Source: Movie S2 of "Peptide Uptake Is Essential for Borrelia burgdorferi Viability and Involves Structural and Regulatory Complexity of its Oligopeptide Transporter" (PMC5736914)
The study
B. burgdorferi, the Lyme disease spirochete, makes almost no amino acids itself and has an oligopeptide transport (Opp) system powered by the ATP-hydrolysing pair OppDF (the nucleotide-binding domain, NBD). The authors made a conditional NBD mutant (BbAG132, strain B31 background) in which oppDF is expressed from an IPTG-inducible promoter, and test what the transporter does for the bacterium in culture and in animals.

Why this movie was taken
It belongs to a set of three on motility: wild type (Movie S1) and NBD mutants deprived of peptide uptake by omitting IPTG (Movies S2 and S3). This one shows the starved mutant in BSK-II culture medium. It is dark-field microscopy, single panel, with no fluorescent marker: brightness is scattered light, so cells and particles in the medium appear bright on black. 40× objective (×400); 20 frames, 0.13775 s apart, 2.755 s in total. No scale bar or clock; days without IPTG not stated.

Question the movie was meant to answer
What are the shape and movement of a spirochete lacking OppDF induction, and how does movement vary along the cell?

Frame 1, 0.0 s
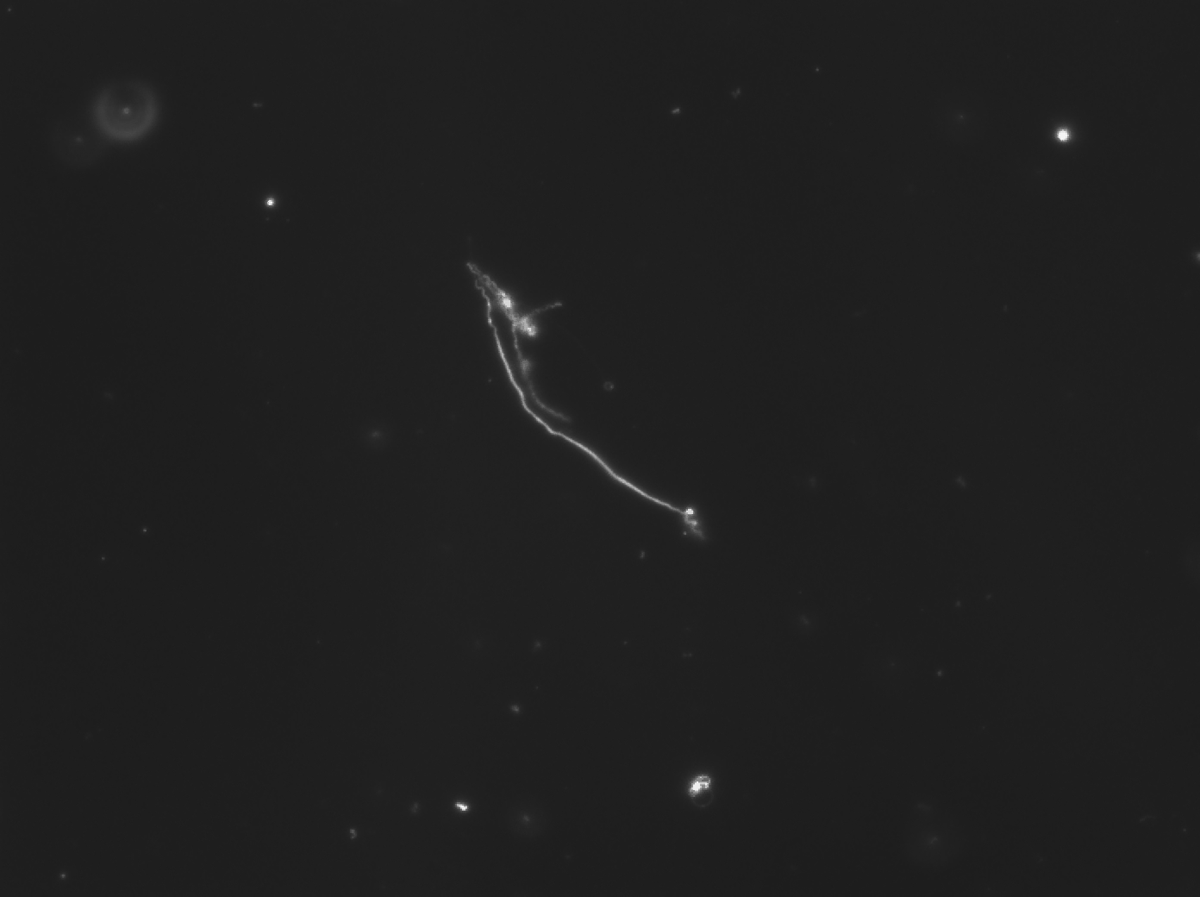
The subject is a Lyme spirochete whose peptide supply has been switched off. *B. burgdorferi* is known to swim with flagella enclosed in its periplasm: motors near both poles, driven by the ion gradient across the inner membrane, turn flagellar bundles that wrap the cell cylinder and send waves backward along it (PMC11750108). The flagella also give the body its wave shape, so shape and motility share one machine. Building that machine, growing and dividing all need amino acids, which this bacterium gets largely as peptides. Binding proteins capture them, a membrane channel passes them in, and OppDF burns ATP to drive the import. Without IPTG, oppDF should be largely off. The movie asks what shape and movement remain, and whether all parts of the cell still move alike.

Here the mutant is a thin, continuous filament more than three times as long as the wild-type cell filmed at the same magnification, so it may be an undivided cell or a chain. Its long middle has only shallow, irregular bends. Short bends survive where it nears a bright clump, and the fainter strands from that clump are finely bent too, so the clump may be several entangled spirochetes. The other end carries a bright tangle, which could be a coiled cell end, membrane blebs or attached debris. A single frame cannot show whether any motors are turning.

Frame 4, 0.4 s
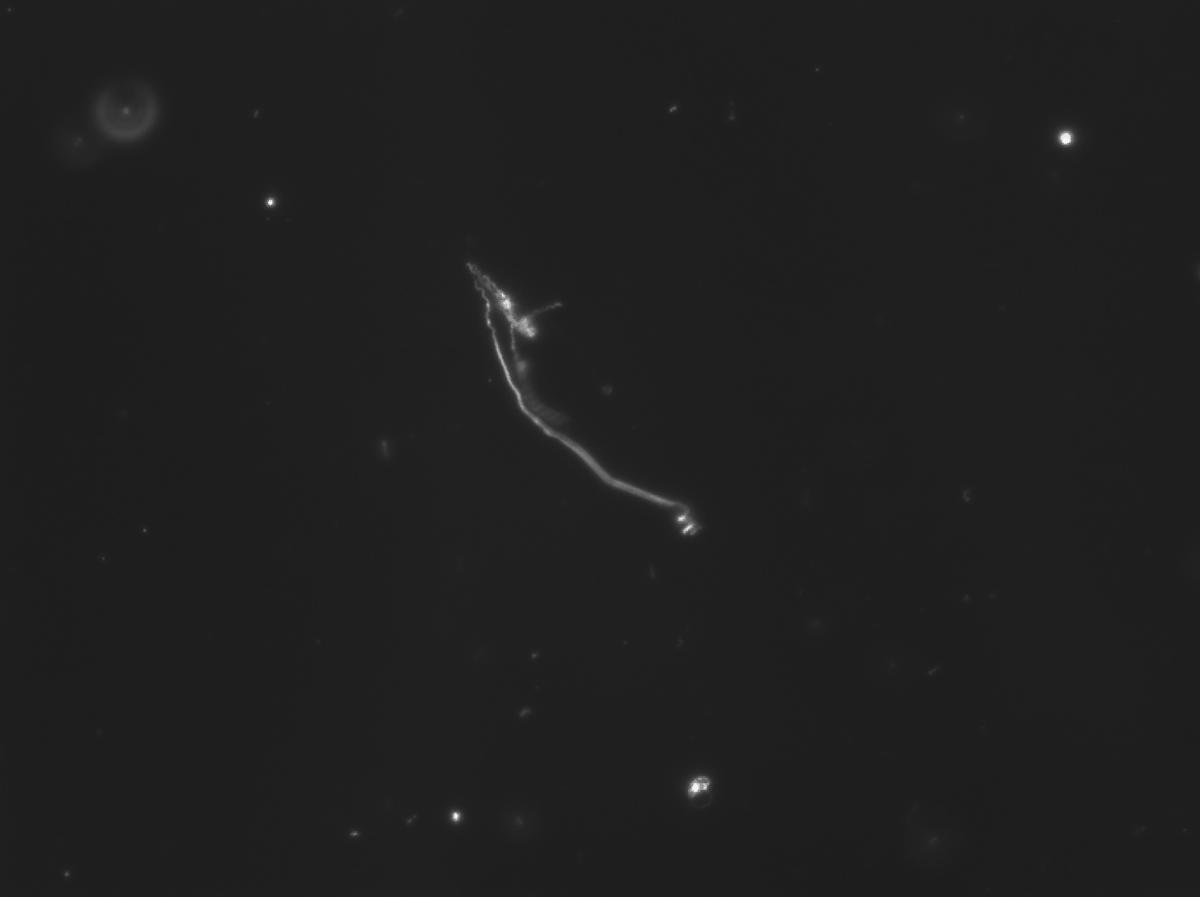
The starved mutant still moves, but unevenly: one end is active while the other stays put. At the free end, the bright tangle changes pose in every frame: compact at 0.1 s, stretched outward roughly in line with the cell at 0.3 s, then turned across it as two short bright bars at 0.4 s. Motors at the free pole are probably still turning, which would mean that some ion gradient and earlier-built flagella persist without oppDF induction. The tangle moves with the cell, favouring a coiled end or an attached bleb over loose debris.

By 0.4 s the adjoining half of the cylinder has swung sideways, its kink sharper and its outline smeared, while the clumped end remains crisp. This sideways swing is weaker evidence for motors. The neighbouring strand smears in the same frame and swings the same way, and free particles also shift that way, so a pulse of fluid probably pushed both filaments. The cell gains no ground, perhaps because the clump holds it or because no regular wave travels along the body.

Sampling is too sparse to give a rotation rate or direction.

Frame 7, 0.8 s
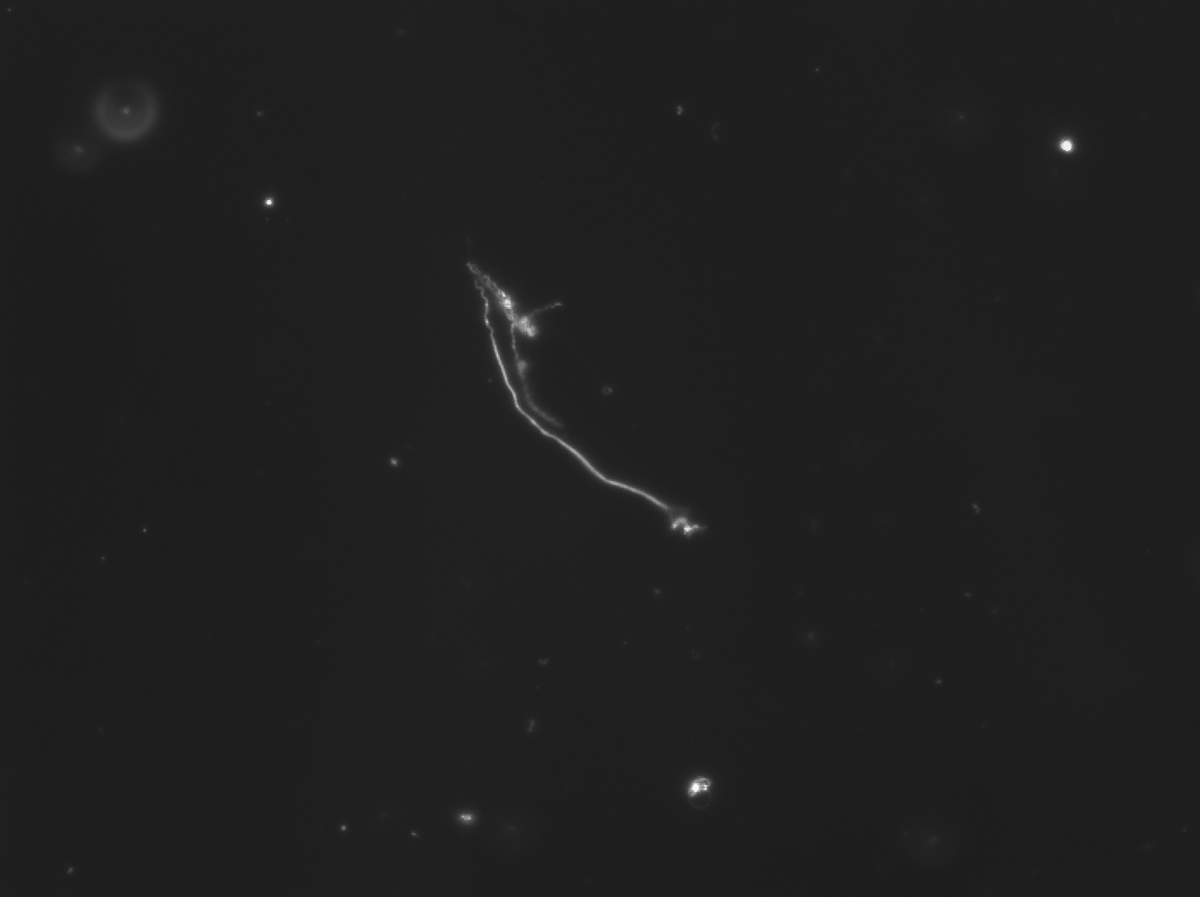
The starved mutant's free pole keeps changing pose, with most of the movement now beyond the kink. The body, smeared at 0.4 s, is sharp by 0.6 s, with the end tangle hooked sharply across the cell axis. At 0.7 s the segment next to the tangle blurs and bows. By 0.8 s it settles into a shallow arch, and the tangle has swung to extend outward. The kink slides sideways by about one cell width up to 0.6 s, together with the neighbouring strand, and then partly returns. It keeps its place along the cell, however, so bending is not seen travelling down the cylinder as a wave.

Probably the polar motors still generate torque that twists and flexes this terminal segment without driving a wave through the rest. In wild-type cells, flagellar bundles from the two poles often overlap mid-cell (PMC11750108); shortened or disordered bundles could explain the difference, but flagella are not visible here.

The clumped end stays fixed while free particles drift past, which strengthens the case that it is tethered. Lack of progress therefore cannot be blamed on weak thrust alone.

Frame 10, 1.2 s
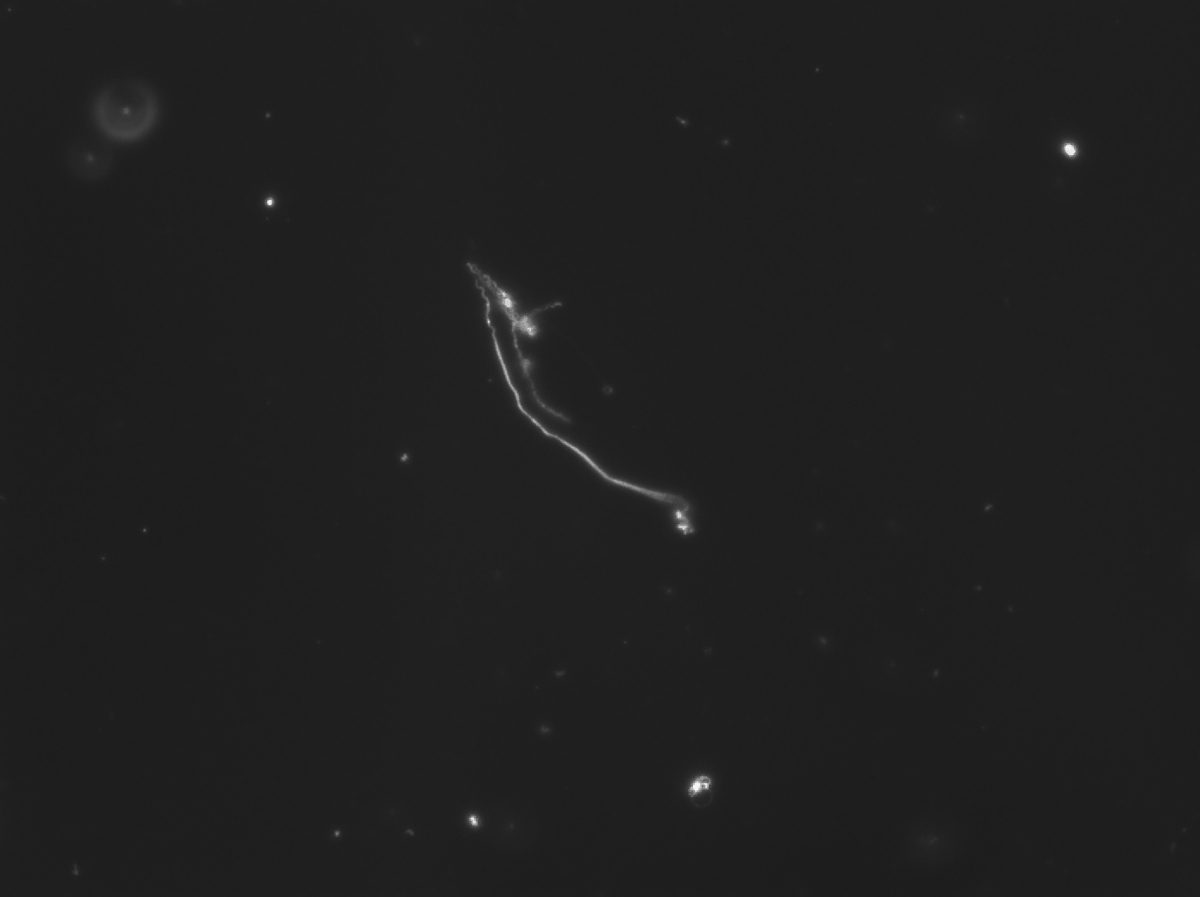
The starved mutant's free pole now repeats itself, as expected if something cyclic drives it. The tangle points outward at 0.8 s, looks compact at 1.0 s, returns almost exactly to its outward pose at 1.1 s, then hooks sharply across the cell axis at 1.2 s, much as it did at 0.6 s. The adjoining segment bows at 1.0 s and has straightened by 1.2 s, blurring only near its tip. Free particles meanwhile drift steadily one way, so fluid flow alone poorly explains an end that keeps reversing. This strengthens the case for working polar motors, powered by a surviving ion gradient.

The end could be rotating, with the compact view a foreshortened one, or flexing back and forth; these frames cannot separate the two. The kink and everything toward the clump stay nearly still, so the torque is probably spent locally, bending the tip at a flexible junction rather than driving a wave along the cylinder.

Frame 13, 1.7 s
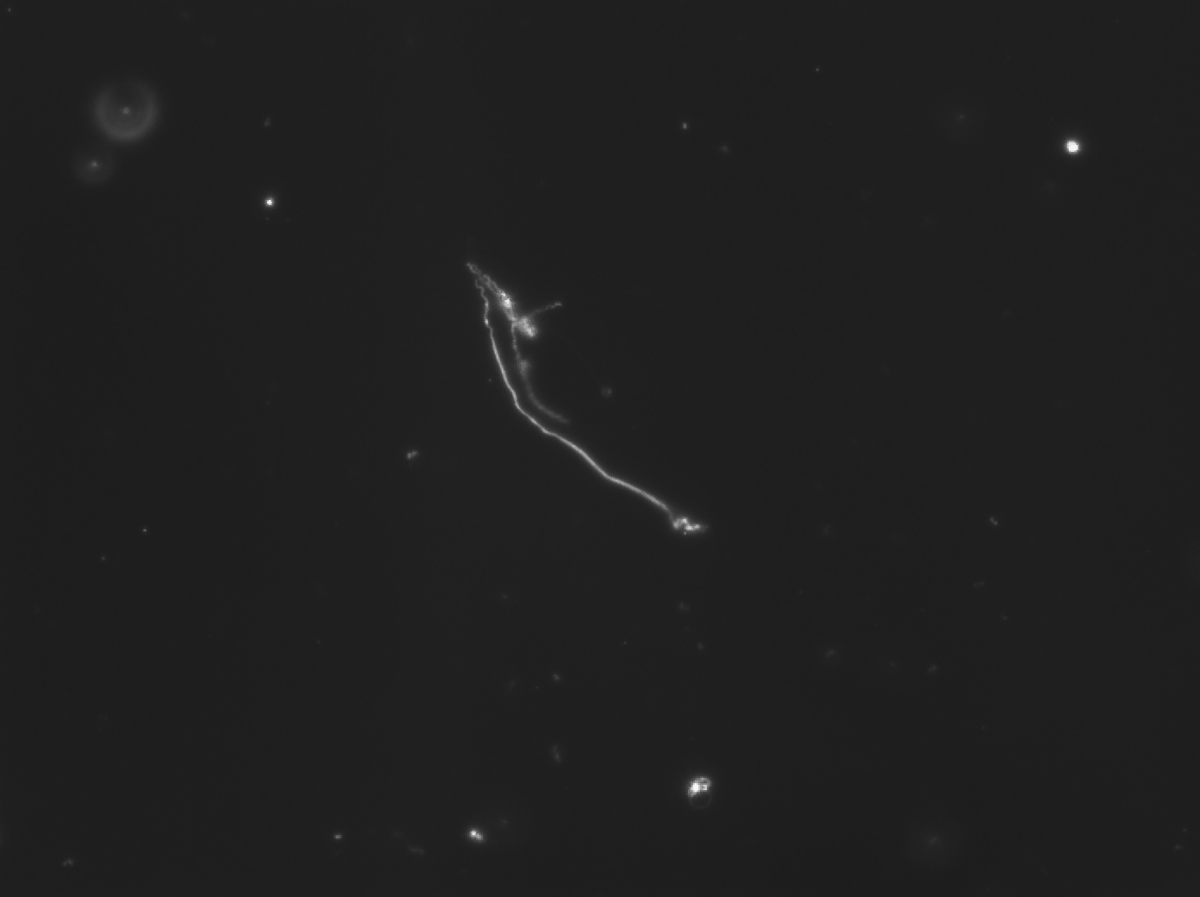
The mutant's free pole goes through another hook-and-release, and the segment behind it moves as well. The tangle stays hooked across the cell axis through 1.4 s, becomes compact at 1.5 s and points outward again at 1.7 s. Meanwhile the segment swings about the kink: it looks doubled at 1.4 s, bows and smears at 1.5 s, then sharpens into a gentle arch more in line with the rest of the cell.

The doubled outline probably means the segment occupied two positions within one exposure. The pole may therefore beat faster than the frames sample, so its repeated poses need not mark the true cycle. Polar motors probably load the tip, but elastic recoil of the cylinder and flagella could supply the release; at this scale viscosity leaves no inertia to carry it.

At 1.4 s the tangle resolves into a zigzag of linked knots, consistent with a coiled end or a chain of blebs. The half toward the clump shifts sideways by up to its own width, in step with the neighbouring strand and drifting particles, so a fluid push explains that small motion better than torque from the pole.

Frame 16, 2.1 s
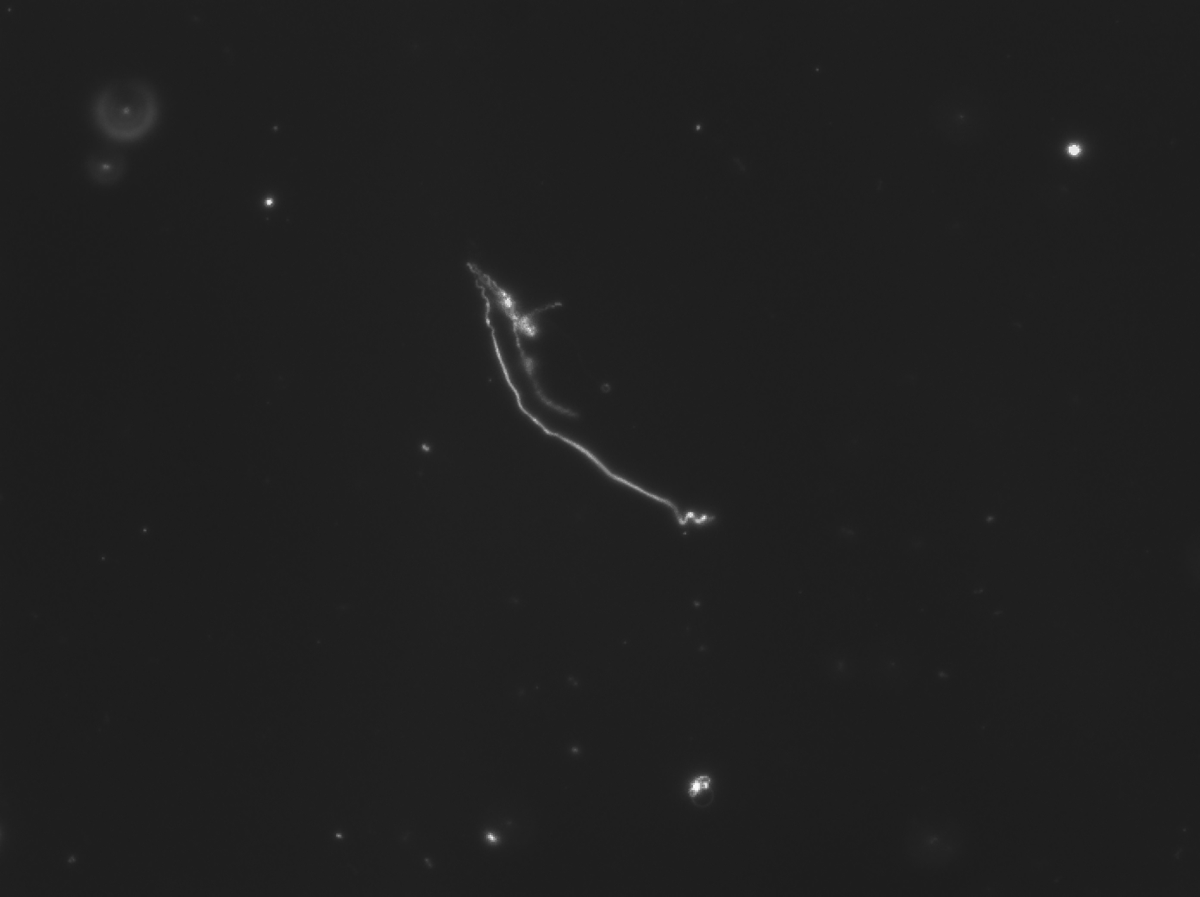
The mutant's free pole now shows what its moving end probably is: a tightly waved stretch of the cell itself. At 2.1 s the cylinder turns sharply and appears to run straight into a compact zigzag, which favours a coiled cell end over the chain of blebs considered earlier. Its bends lie closer together than the waves of the wild-type cell filmed at the same magnification, about 15 against 21 units on the same scale. Flagella give this species its wave shape, so the zigzag may be where a working flagellar bundle still bends the cylinder, while the smoother middle has too little flagellar coverage to be shaped or driven. Wrinkling of the cell end by damage remains possible.

The end again moves in the order hooked at 1.8 s, compact at 1.9 s and outward by 2.1 s, as it did from 1.4 to 1.7 s. A repeated order suggests a driven cycle better than random jostling does. The segment behind it doubles, bows, then straightens, and slight blur reaches just past the kink at 1.8 and 1.9 s. Torque from the pole therefore probably spreads a short way along the cell and is lost to viscous drag and elastic bending, without propelling it.

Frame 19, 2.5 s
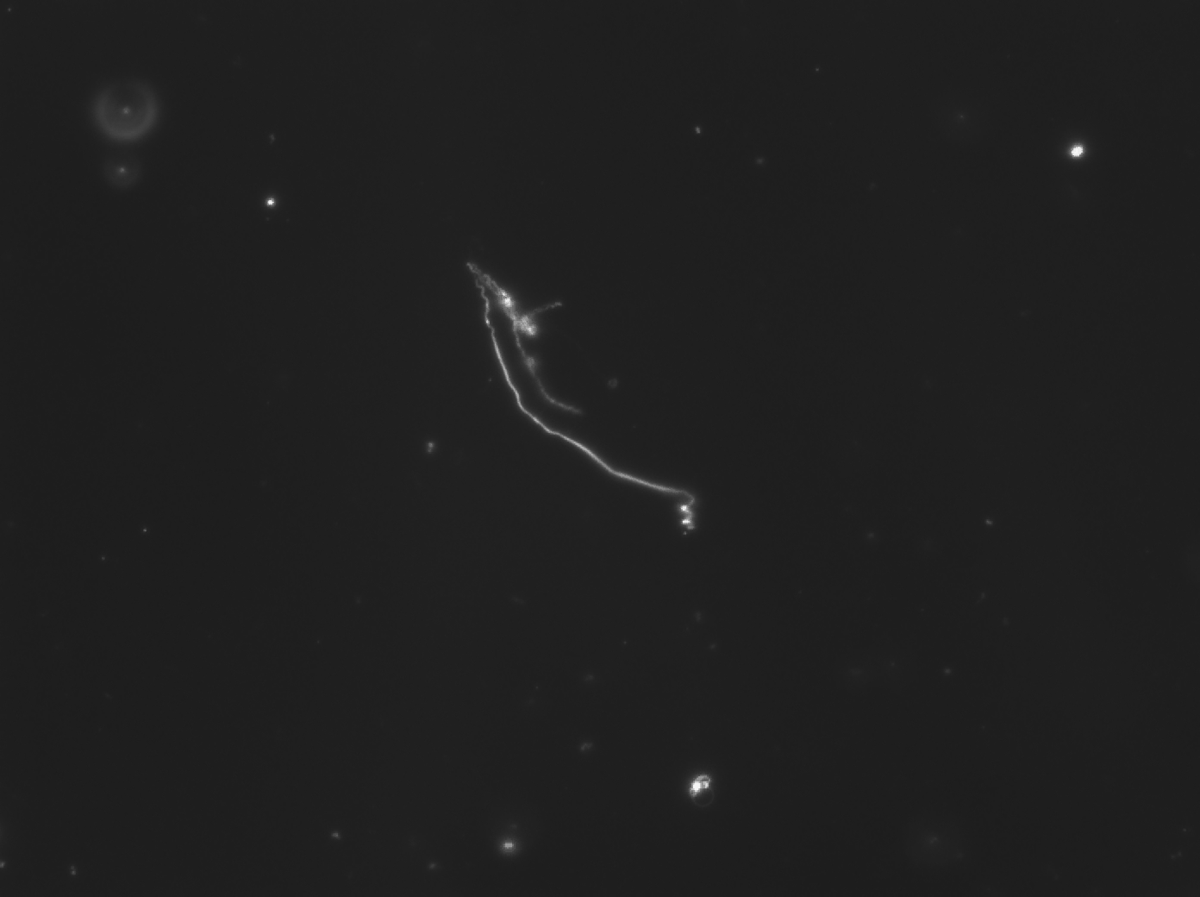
The mutant's free end makes another stroke, and its parts move in opposite senses, which points to bending generated inside the cell. At 2.2 s the coiled end still points outward, but its small bends have changed shape. By 2.3 s it has begun to hook, in nearly the pose of 0.4 and 1.8 s, with the adjoining cylinder smeared, and by 2.5 s it is hooked fully across the axis. Meanwhile the segment behind it swings the other way about the kink. Drifting fluid would tend to carry both the same way, whereas torque acting across their junction would turn them apart, so polar motors remain the likelier cause.

Four hooks have now begun (0.4, 1.2, 1.8 and 2.3 s), each straight from the outward pose, and each release passes through the compact one. This one-way order fits a cycle driven by motors, although a faster beat may be undersampled.

The fine curved neck joining cylinder to zigzag at 2.5 s strengthens the case for one continuous cell. The reshaped bends suggest a wave or a rolling rigid coil, which these frames cannot separate. Beyond the kink, the half toward the clump stays nearly still, so the stroke yields no swimming.

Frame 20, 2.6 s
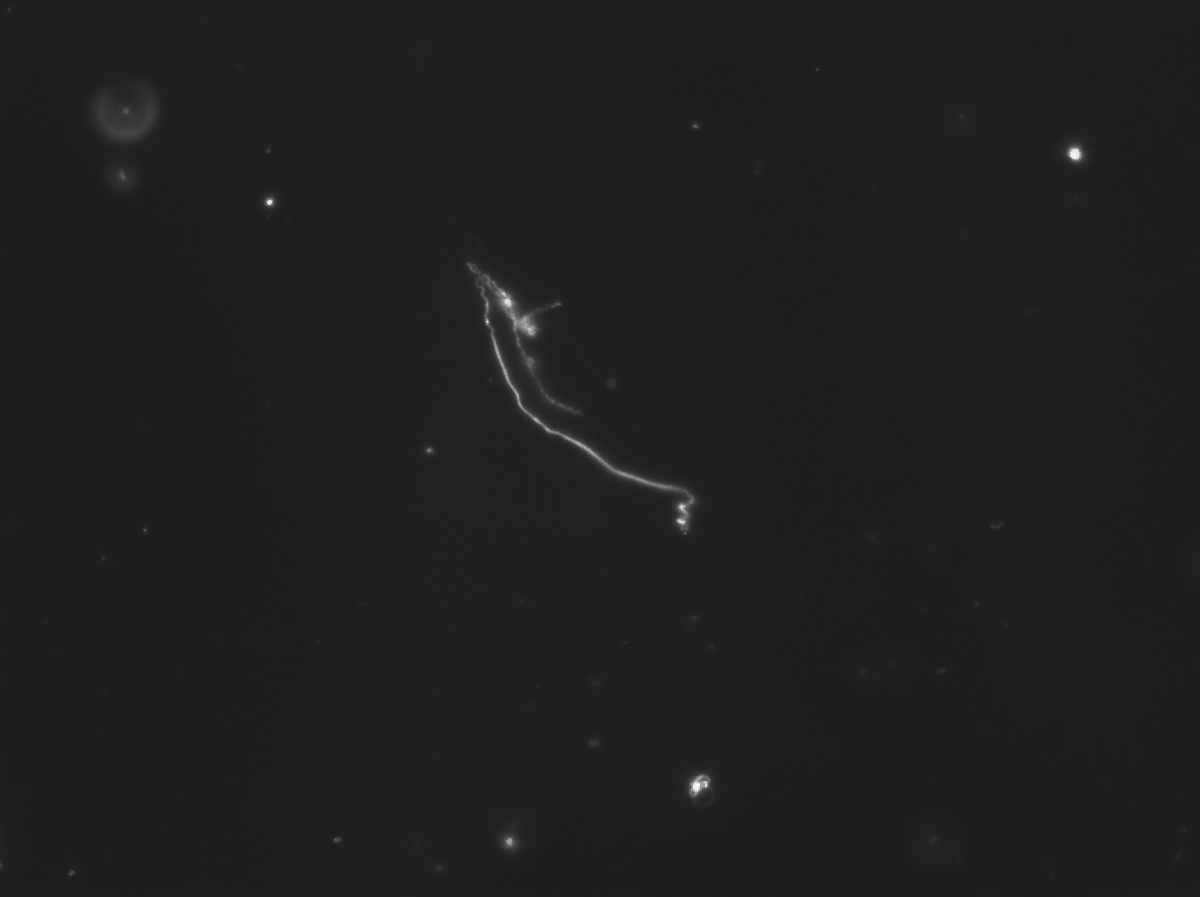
The mutant's free pole pauses in its hooked pose, ending the movie with local activity but no swimming. The coiled end stays across the cell axis from 2.5 to 2.6 s, as it did from 1.2 to 1.4 s, so hooking may be a posture where motor torque and the cylinder's elastic resistance briefly balance; a fast return between frames cannot be excluded. Its small bends shift only slightly, while the neck now runs clearly into the zigzag, again supporting one continuous cell. The adjoining segment and the half toward the clump barely move as free particles keep drifting.

Overall, this starved cell keeps a mobile, tightly bent pole on a long cylinder with little regular wave. Residual polar motors acting on incomplete or disordered flagella would fit, but flagella are unseen. The clump probably tethers the cell, so linking its immobility to lost peptide uptake requires comparison with wild type and other mutant cells.

